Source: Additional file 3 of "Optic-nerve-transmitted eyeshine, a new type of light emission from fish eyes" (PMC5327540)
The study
The authors study eyeshine, the appearance of light coming out of an animal's pupil, in the small bottom-living marine fish Tripterygion delaisi (a triplefin) and three other fish species. They use observation of live fish, light measurements, histology and MRI to ask where such light comes from and what affects its strength.

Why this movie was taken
It is part of the basic description of eyeshine in T. delaisi. The inside of the eye of a live fish is filmed through its pupil with an endoscope attached to a Nikon D4 camera. The fish is lit only from above; no light is sent through the endoscope. The filmed region is the optic disc (where the nerve fibres leave the eye as the optic nerve) and the retina around it. There is no stain or fluorescent marker; colours are those recorded by the camera. Single view, no panels. Timing and scale are not given.

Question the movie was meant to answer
With light coming only from above the fish, how do the optic disc and the surrounding retina look from inside the eye?

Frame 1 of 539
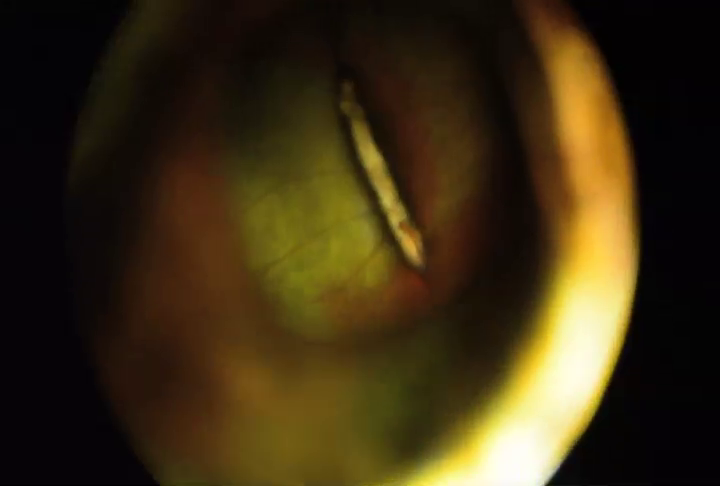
The living triplefin's eye is being viewed through its own pupil, so the endoscope looks past the lens onto the retina. Photoreceptors line the back of the eye against a pigment epithelium that normally absorbs stray light. Ganglion-cell axons run across the retina's inner surface and gather at the optic disc, where they leave as the optic nerve; that exit interrupts both photoreceptors and pigment epithelium. Because light falls only from above the fish, the movie asks which tissues send light back toward the pupil, and how strongly.

At this moment the optic disc is the brightest sharply defined structure on the fundus: a long, narrow, pale slit with a dark rim, probably pigment at the edge of the nerve exit. Fine dark lines crossing the retina on one side of it are probably blood vessels, some converging on the disc, and a darker patch near one end of the slit may be a vessel or tissue covering it. The retina returns uneven light: the flank with the lines is nearly as bright as the disc beyond a dark strip, the other less than half as bright in recorded values. The disc could be scattering light that entered the pupil, or passing on light that came through the head and along the optic nerve. The retina has two routes as well: in scorpionfish, light from above also crosses the eye wall and pigment epithelium and leaves through the pupil (PMC5943592). One frame cannot separate these. The blurred, saturated crescent at the periphery is probably directly lit tissue near the pupil margin, such as the iris, not retina.

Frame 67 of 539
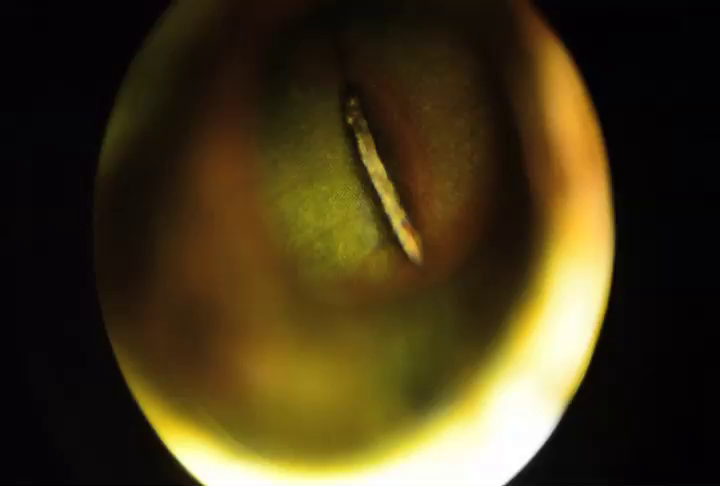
The triplefin's head or eye rocks gently and regularly against the endoscope. Blurred pupil-side tissue swings toward the disc and back about every 13 frames while the disc itself stays nearly still. So steady a beat is probably gill ventilation moving the head, although a heartbeat or another regular movement of the set-up is possible; no frame rate is given, so the rate per second is unknown.

Meanwhile a different depth of the retina comes into focus. The fine dark lines next to the disc, probably vessels on the inner retinal surface, fade gradually, while a fine, nearly regular grain appears on both sides of the disc. This grain is probably the photoreceptor mosaic, which lies deeper, although pigment-epithelium texture could look similar. The whole circular field shrinks along with the disc, which points to camera refocusing rather than the fish moving its lens to accommodate.

The disc stays a narrow, bright slit with a dark border, brighter than the adjoining retina at both focal depths, so its brightness does not depend on one focal setting. Its surface is mottled, and the darker patch near one end stays in place, consistent with a vessel or tissue on the nerve head. Whether the disc's light arrives through the pupil or through the head remains unresolved.

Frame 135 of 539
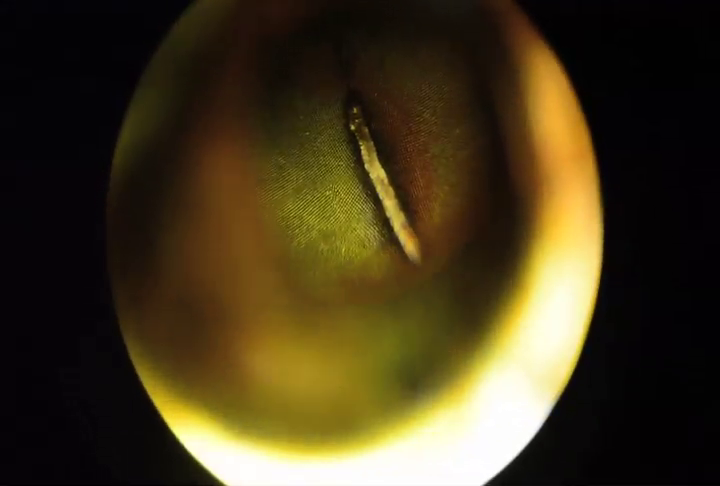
The triplefin's retina now shows its receptor lattice. Parallel rows sharpen on both sides of the optic disc and run right up to its dark rim, while the disc itself lacks them. Such long, even rows strengthen the earlier reading of a photoreceptor mosaic, probably cones, and weaken the pigment-epithelium alternative. In this species, twin and single cones form a regular square mosaic over most of the retina (PMC5732991); with detail this fine, though, camera sampling could alter the apparent row spacing. The rows emerge as focus shifts, not because cells rearrange. Light adaptation need not darken such a retina: in scorpionfish and toadfish, pigment moving in between the cones clears a path for light to and from the choroid (PMC5943592). No pigment movement is visible here.

The missing rows fit the disc as a receptor-free blind spot. It remains brighter than the adjacent retina, probably because its nerve tissue scatters light with little pigment over it, though light arriving through the head is still possible. The regular rocking of pupil-side tissue, about every 13 frames, continues unchanged, so it is independent of the refocusing.

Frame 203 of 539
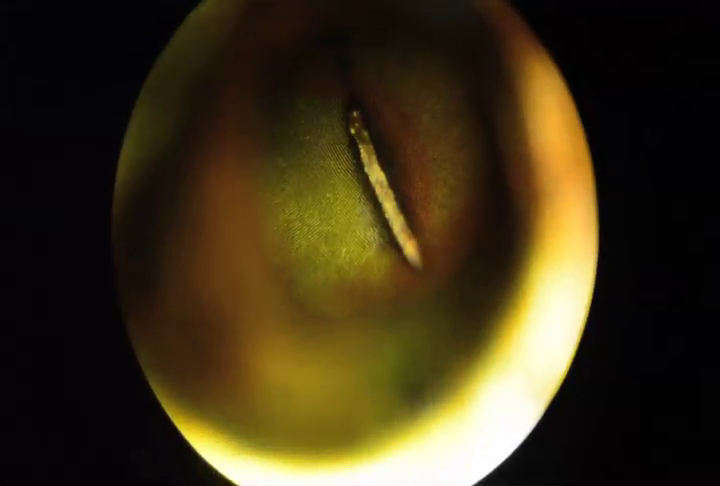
The eye shows no lasting physiological change, but its regular rocking continues: pupil-side tissue swings toward the disc and away again about every 13 frames, superimposed on slower drifts. Gill ventilation remains the likeliest driver, because single eye rotations or instrument drift would not keep such an even beat. On one stronger outward swing in the second half, the saturated crescent moves well away from the disc and uncovers more retina beyond the disc's lower end, then returns; the disc itself hardly moves. This parallax supports placing the crescent well in front of the retina, near the pupil. The pupil's size cannot be judged from this, so it is not evidence of an iris response.

The briefly exposed strip is still dimmer than the disc, so the contrast extends to more of the surrounding retina. The disc keeps its brightness through these slight changes in view, which argues weakly against a narrow mirror-like glint and fits diffuse scattering by nerve tissue; light coming through the head would look the same. Receptor rows remain next to the disc but soften farther out, probably because the curved retina leaves the focal plane, not because photoreceptors move.

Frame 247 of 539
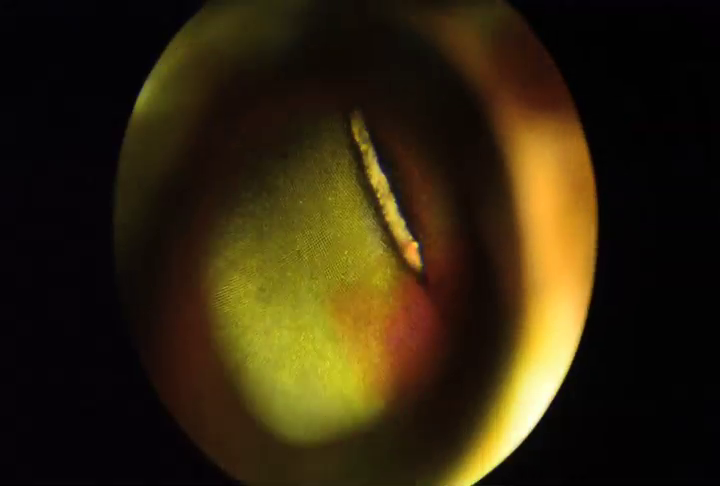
The triplefin's eye changes its alignment abruptly late in this interval, after the regular 13-frame rocking had carried on almost to that point. Over about five frames pupil-side tissue moves aside and uncovers a wide strip of retina beyond the disc's lower end. The passage is continuous, so this is a real movement: an eye rotation is likely, though fish or endoscope movement could do the same. The retina itself has not visibly changed state.

This retina now returns much more light, as much as the disc in its brightest part, while the disc barely brightens. The earlier contrast was therefore partly a matter of where the light fell, not only of receptor pigment against nerve tissue. Beside the disc tip, a patch returns mostly long wavelengths, probably light filtered through blood-rich or pigmented tissue.

The disc keeps its dark rim, but its upper end is no longer clearly darker, so that patch was probably partly shading rather than a fixed vessel. The receptor rows now look cross-hatched, as expected for the square cone mosaic known from this species (PMC5732991), though camera sampling may contribute. A small dark spot, new in this view, lies among the rows farther out; it may be a local patch of pigment or a dip in the retina.

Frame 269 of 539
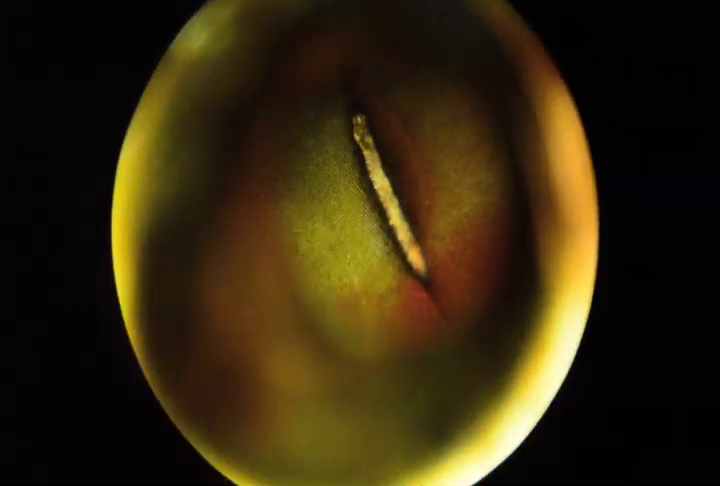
The triplefin's eye continues to shift relative to the endoscope: a short jolt closes the lower window and partly reverses, then the view slides sideways, fastest at the end. Blurred pupil-side tissue withdraws from the retina on the far side of the disc while covering the lower and opposite parts, yet the disc barely moves. This parallax favours a changed viewing path; the smaller retinal window alone does not show pupil constriction.

The newly exposed retina is also dimmer than the disc, so the contrast now holds on both flanks. The strongly lit retina of the previous note is largely hidden, while the disc stays bright, as diffuse scattering or light arriving through the head would both allow.

A dark seam continues from the disc's lower tip, with long-wavelength return on both sides. It probably marks the retained embryonic fissure and its falciform process, which in this species leave a gap in the retina running from the optic nerve head toward its nasal-ventral edge (PMC5732991). The disc's seam end would then point nasal-ventrally. Such a process usually carries vessels in teleosts, so fissure and vessel are not rival readings. The reddish zone stays beside the tip but changes in strength, suggesting local blood or pigment under shifting illumination.

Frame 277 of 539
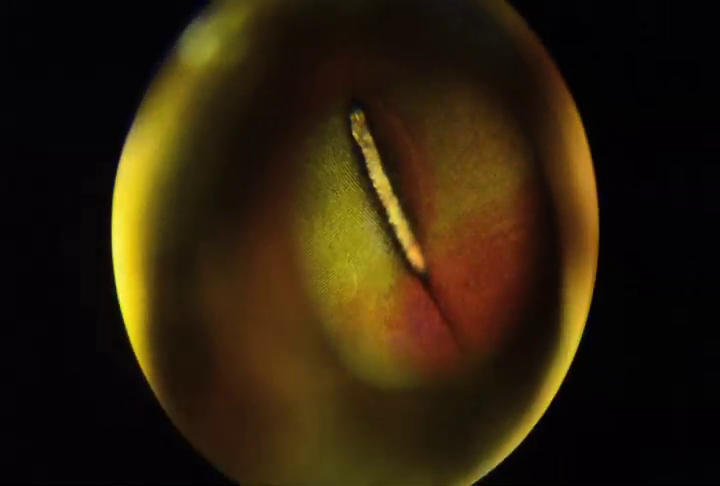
The triplefin's eye makes a quick step and then holds nearly still: blurred pupil-side tissue clears the seam end of the disc in the first third of the interval, then stays put. A small saccade followed by fixation would fit this rhythm, but a nudge of fish or endoscope would too. The disc hardly moves, so the wider retinal window does not demonstrate dilation.

The uncovered seam runs straight on from the disc tip, and the long-wavelength zones on its two flanks differ in hue. A line dividing unlike tissue areas favours a fissure remnant over a simple vessel, although vessels often run along such fissures. The zones keep their strength while the eye is steady, so their recent growth came largely from uncovering, not a change in blood flow. Their colour may come from light filtered through choroidal blood or pigment.

The disc remains much brighter than either flank, again without revealing its light's route.

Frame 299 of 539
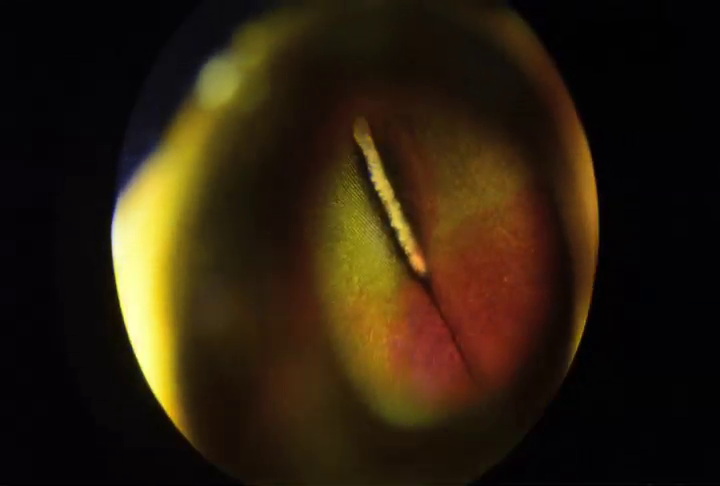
The triplefin's eye rocks relative to the endoscope rather than holding steady: blurred pupil-side tissue first closes slightly over the retina, then clears the seam end of the disc, partly returns, and begins to clear it again. The two closures lie about 13 frames apart, the same beat as early in the movie, so ventilation probably still drives part of this movement, on top of small eye movements or handling; it weakens the earlier saccade-and-fixation reading. The disc itself moves far less, so the changing window is not evidence of iris contraction.

The rocking uncovers a longer stretch of the dark seam, still running straight on from the disc tip and still separating zones of different hue, which modestly supports a fissure remnant. These zones keep their place beside the seam, suggesting local differences in pigment or blood, although stationary lighting could contribute. The retina beside them brightens at widest exposure and then dims, while most of the disc stays bright. Only its far end dims and loses its dark cap, probably because out-of-focus pupil-side tissue now veils it.

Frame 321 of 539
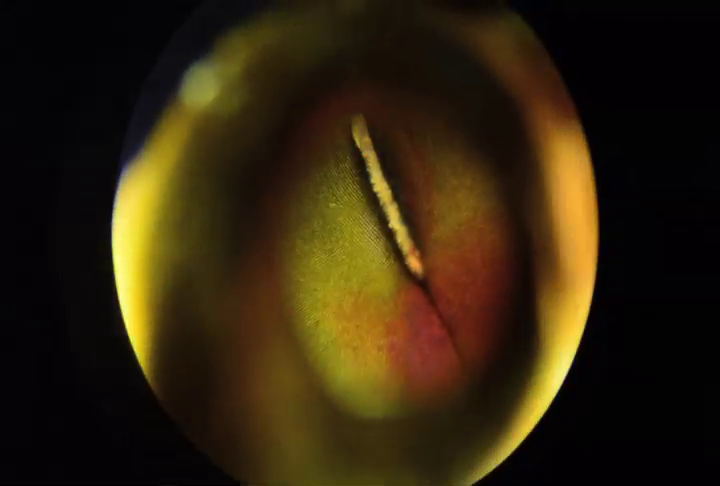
The triplefin's eye makes one slow swing relative to the endoscope: pupil-side tissue first closes over the flank of the disc where the receptor rows show best, then retreats past its starting position, exposing more of that flank and covering part of the other. Opposite margins of the window shift the same way, which points to a sideways displacement rather than iris constriction or dilation.

The hue zones stay fixed to the disc and seam as the window sweeps across them, including the border running obliquely from the disc tip between reddish and paler retina. This strengthens the case for local differences in pigment or blood, although light reaching fixed parts of the eye wall through different tissues could also produce them.

Receptor rows extend well out into the newly exposed flank, so the mosaic is not confined to the disc margin. That retina returns considerable light, yet the disc stays brighter, still without revealing its light's route.

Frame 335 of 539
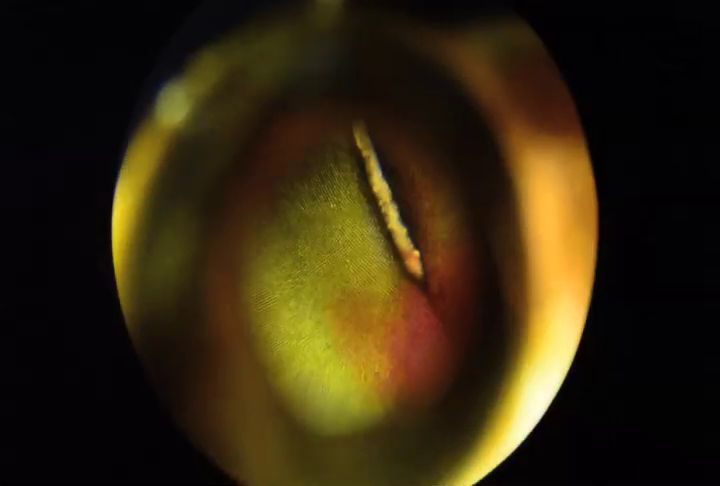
The triplefin's eye continues its sideways shift relative to the endoscope in two steps separated by a brief near-pause. Pupil-side tissue uncovers more retina on the flank where the rows show best and closes over the opposite flank and the far end of the seam, while the disc hardly moves. The seam is therefore being hidden, not lost, and the unequal margins again argue against an iris response.

The newly exposed retina carries fine rows far from the disc, running in more than one direction, as expected if an orderly receptor mosaic follows the curved eye wall. Its outer part brightens until it matches the disc, so the disc's advantage depends on which retina is lit and viewed. The hue zones still keep their place beside the seam.

The disc keeps its width and its dark band on the covered flank, but its upper end fades and then partly recovers. Out-of-focus pupil-side tissue veiling that end would do this; nothing suggests that the nerve head itself changes.

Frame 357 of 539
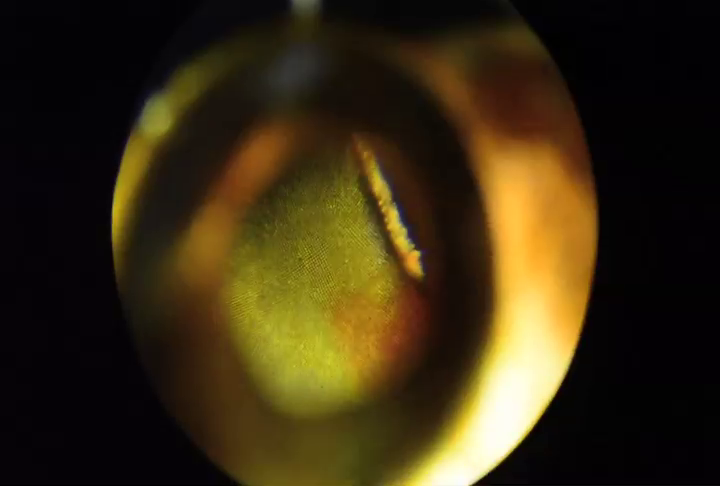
The triplefin's eye makes one quick shift relative to the endoscope, then drifts slowly the same way as before. Pupil-side tissue closes over the disc's far flank and the seam, and the opposite edge of the retinal window moves outward slightly. An elongated, blurred strip just beyond that edge brightens late. It lies inside the dark pupil margin, so it may be fundus light bent near the lens edge, although lit front-of-eye tissue is possible. These unequal changes again argue against an iris response.

The pinkish zone by the seam shrinks and turns dimmer and more orange. Earlier notes leaned on its stable hue as evidence of local pigment or blood; this change shows that light direction or partial veiling also contributes. Receptor rows, clearly cross-hatched in mid-retina, cross part of the orange zone, so its colour probably arises behind the receptors or in the incoming light, not from tissue replacing them.

The disc's lower part stays bright and sharp while its far flank goes nearly dark; its upper third fades early and recovers only in part, probably veiled. The outer row-bearing retina on the open flank is now at least as bright as the disc, so where light falls still decides the ranking, and the disc's light route is unresolved. The small dark spot among the rows is in view again at its earlier distance from the disc.

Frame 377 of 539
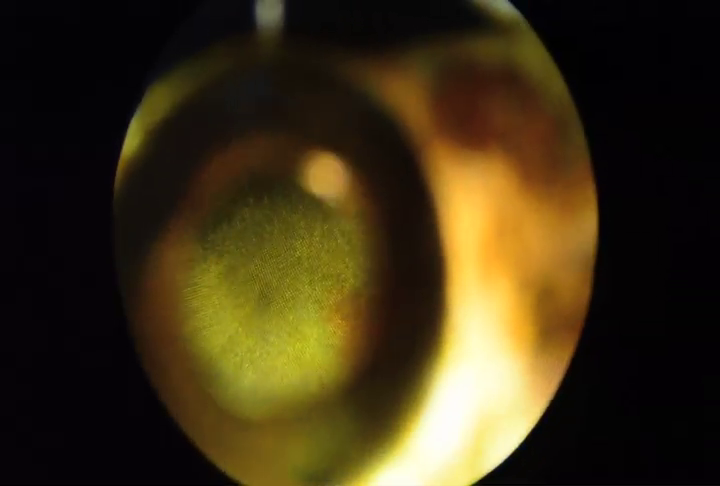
The triplefin's eye and the endoscope go further out of line, quickly after a slow start, until the pupil margin cuts off the optic disc. The disc stays bright at first, then fades along its whole length while its outline is still recognisable, and is gone by the end. Both margins of the retinal window shift the same way, so this fits blocked or veiled light rather than a change in nerve tissue or iris constriction, although lost illumination could contribute.

As the disc fades, its upper end bends over into a blurred round glow that remains when the disc is gone. Because the two are continuous at first, the glow is probably disc light bent and defocused near the lens edge. The elongated strip noted earlier dims and joins an arc around the window, so it too is probably an image formed near the lens edge.

The lattice persists in mid-retina but gives way to radial streaks outward, perhaps receptors seen obliquely or lens-edge blur. The small dark spot among the rows now lies near the middle of the window. It has kept its place on the retina, so it is a lasting local feature, perhaps pigment or a pit. It is not an obvious match for this species' fovea, which lies dorsally and temporally (PMC5732991): the spot lies about level with the disc's seam end.

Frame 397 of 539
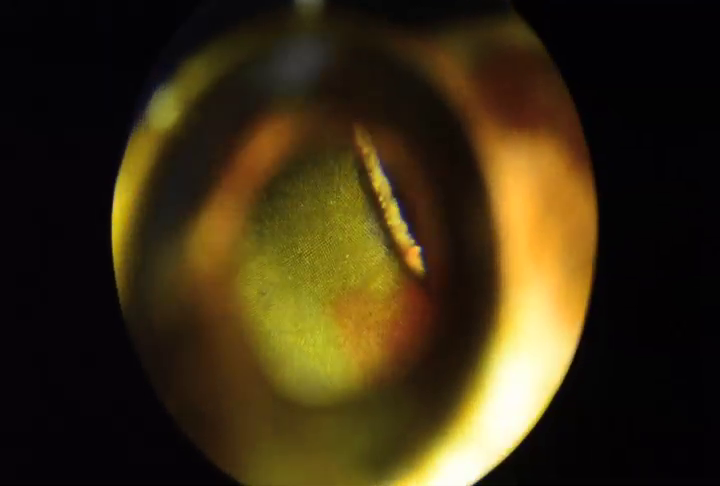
The triplefin's eye holds nearly still against the endoscope for the first half of the interval, then swings quickly back toward its earlier alignment and reveals the optic disc again. The disc returns first as a faint band, then as a sharp, mottled bright strip with its dark rim. This rapid recovery supports a blocked viewing path, not altered nerve tissue, as the cause of its earlier fading, though changed lighting may contribute. The round glow persists while the disc is hidden and stretches back into the disc's upper end as it reappears, which favours disc light bent or defocused near the lens edge over a separate highlight.

The even receptor lattice spreads back toward the disc, while radial streaks remain only near the window's margin, so the streaks follow viewing angle or lens-edge optics. The small dark spot does not go with them: it keeps its place among the receptor rows as the window shifts over it, and ends near the margin. It is therefore part of the retina or the tissue behind it, its nature unknown. The reddish zone is uncovered again just beyond the disc tip, deepest in hue toward the covered margin, as expected if local blood or pigment and oblique light both contribute. The disc again outshines its adjoining flanks, by a route still unknown.

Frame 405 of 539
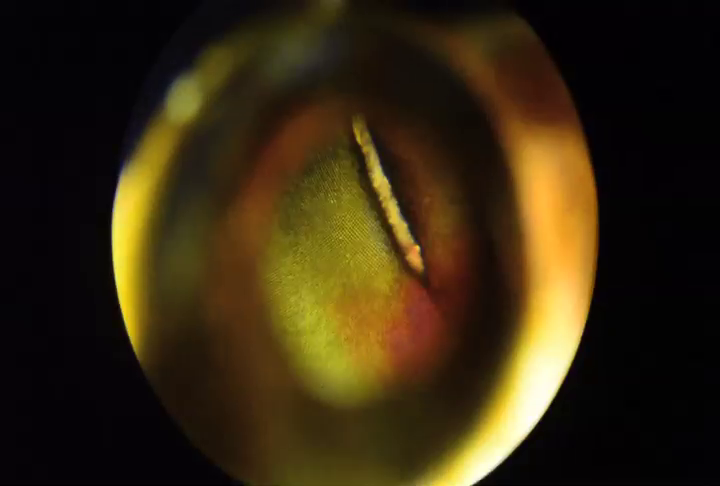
The triplefin's eye keeps swinging back toward its earlier alignment with the endoscope, in small steps with a brief near-pause midway. Pupil-side tissue clears the disc's far flank and closes over the outer retina on the opposite side while the disc hardly moves, so this is again a sideways displacement, not an iris response.

The start of the dark seam reappears at the disc tip, confirming that it had only been hidden. Beside it, the zone that was dim and orange-red regains its pink hue, with a sharp edge along the seam against darker red tissue beyond. Because the hue returns in the same place as the covering margin retreats, its earlier loss was probably mostly veiling or altered light direction. A lasting local difference in pigment or blood therefore regains support, though not proof.

The disc stays evenly bright while its newly exposed far flank remains dim. Nerve tissue thus still outshines the adjoining retina, with the light's route unresolved.

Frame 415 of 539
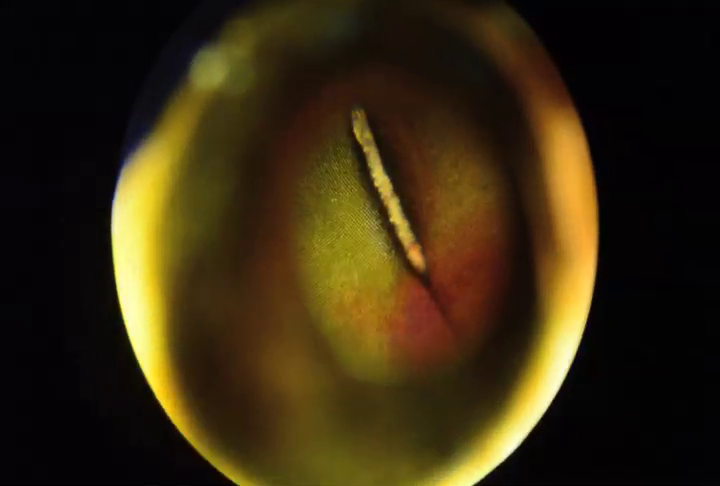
The triplefin's eye keeps sliding back into line with the endoscope at a fairly even pace. Pupil-side tissue uncovers the disc's far flank and closes over the outer row-bearing retina, again a sideways shift rather than an iris response.

A longer stretch of seam emerges, with pink tissue on one side and darker red on the other. The red area again ends at an oblique border with paler retina. This layout returns after being hidden, which favours lasting local differences in blood or pigment along a possible fissure remnant, although lighting still alters their strength.

On the far flank, retina away from the disc is now brighter than the band beside it. That band is therefore not just pupil-margin veiling, as suggested earlier; pigment or shading by a raised nerve head is more likely. The disc's seam-end tip stays more orange than the rest, perhaps from blood there. The disc still outshines both flanks, its light's route unresolved.

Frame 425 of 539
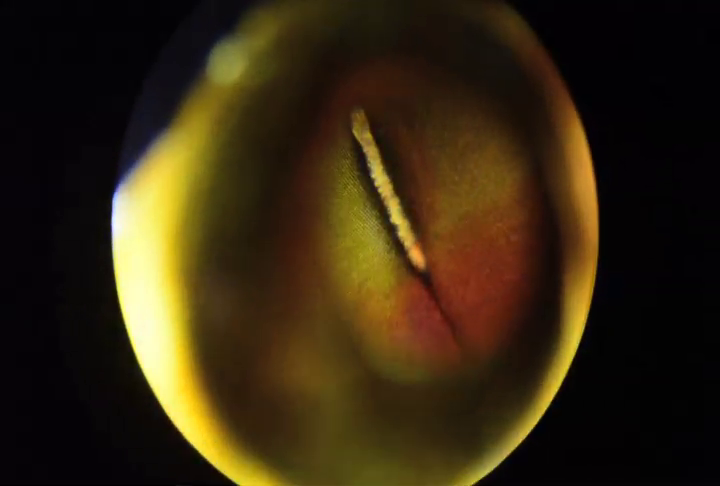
The triplefin's eye keeps sliding relative to the endoscope in the same direction, gently at first and faster through the second half of the interval. Pupil-side tissue closes over the row-bearing flank and clears the opposite flank while the disc stays in place. Both margins move the same way, again without evidence of an iris response.

The far flank now shows a broad, finely speckled red area, bounded by the seam and an oblique border with paler retina. More of it appears as the margin withdraws, so this is exposure, not a rise in blood flow. Across the seam, the pink zone dims only slightly and keeps its hue as the other margin approaches, even though row-bearing retina farther out is being veiled. The hue difference across the seam is thus steady under this change of view, which favours a lasting tissue difference over a lighting effect.

The dark band along the disc's far flank persists as the margin recedes, supporting local pigment or nerve-head shading. The disc's brightness barely changes, leaving its light's route unresolved.

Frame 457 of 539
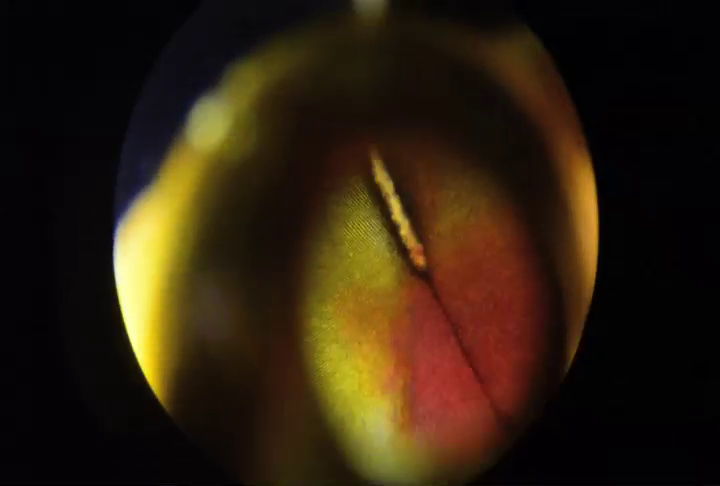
The triplefin's eye reverses its swing relative to the endoscope: pupil-side tissue first closes further over the row-bearing flank, then retreats, slowly and then quickly, toward the seam end. It also hides or foreshortens the disc's opposite end, so the shorter disc reflects viewing geometry, not tissue change. Eye or instrument movement could drive this.

The seam now runs straight far from the disc tip, with broad reddish tissue on both sides. Such length and alignment fit a fissure remnant, perhaps with a vessel along it. The pink zone dulls as it is covered and recovers when exposed, so veiling affects its hue. Its ragged outer edge against paler, row-bearing retina suggests local pigment or blood behind the receptors.

Outer retina near the window's lower margin becomes at least as bright as the disc, while the disc dims and its tip reddens. The disc is therefore not always the brightest fundus tissue; lighting and viewing direction matter.

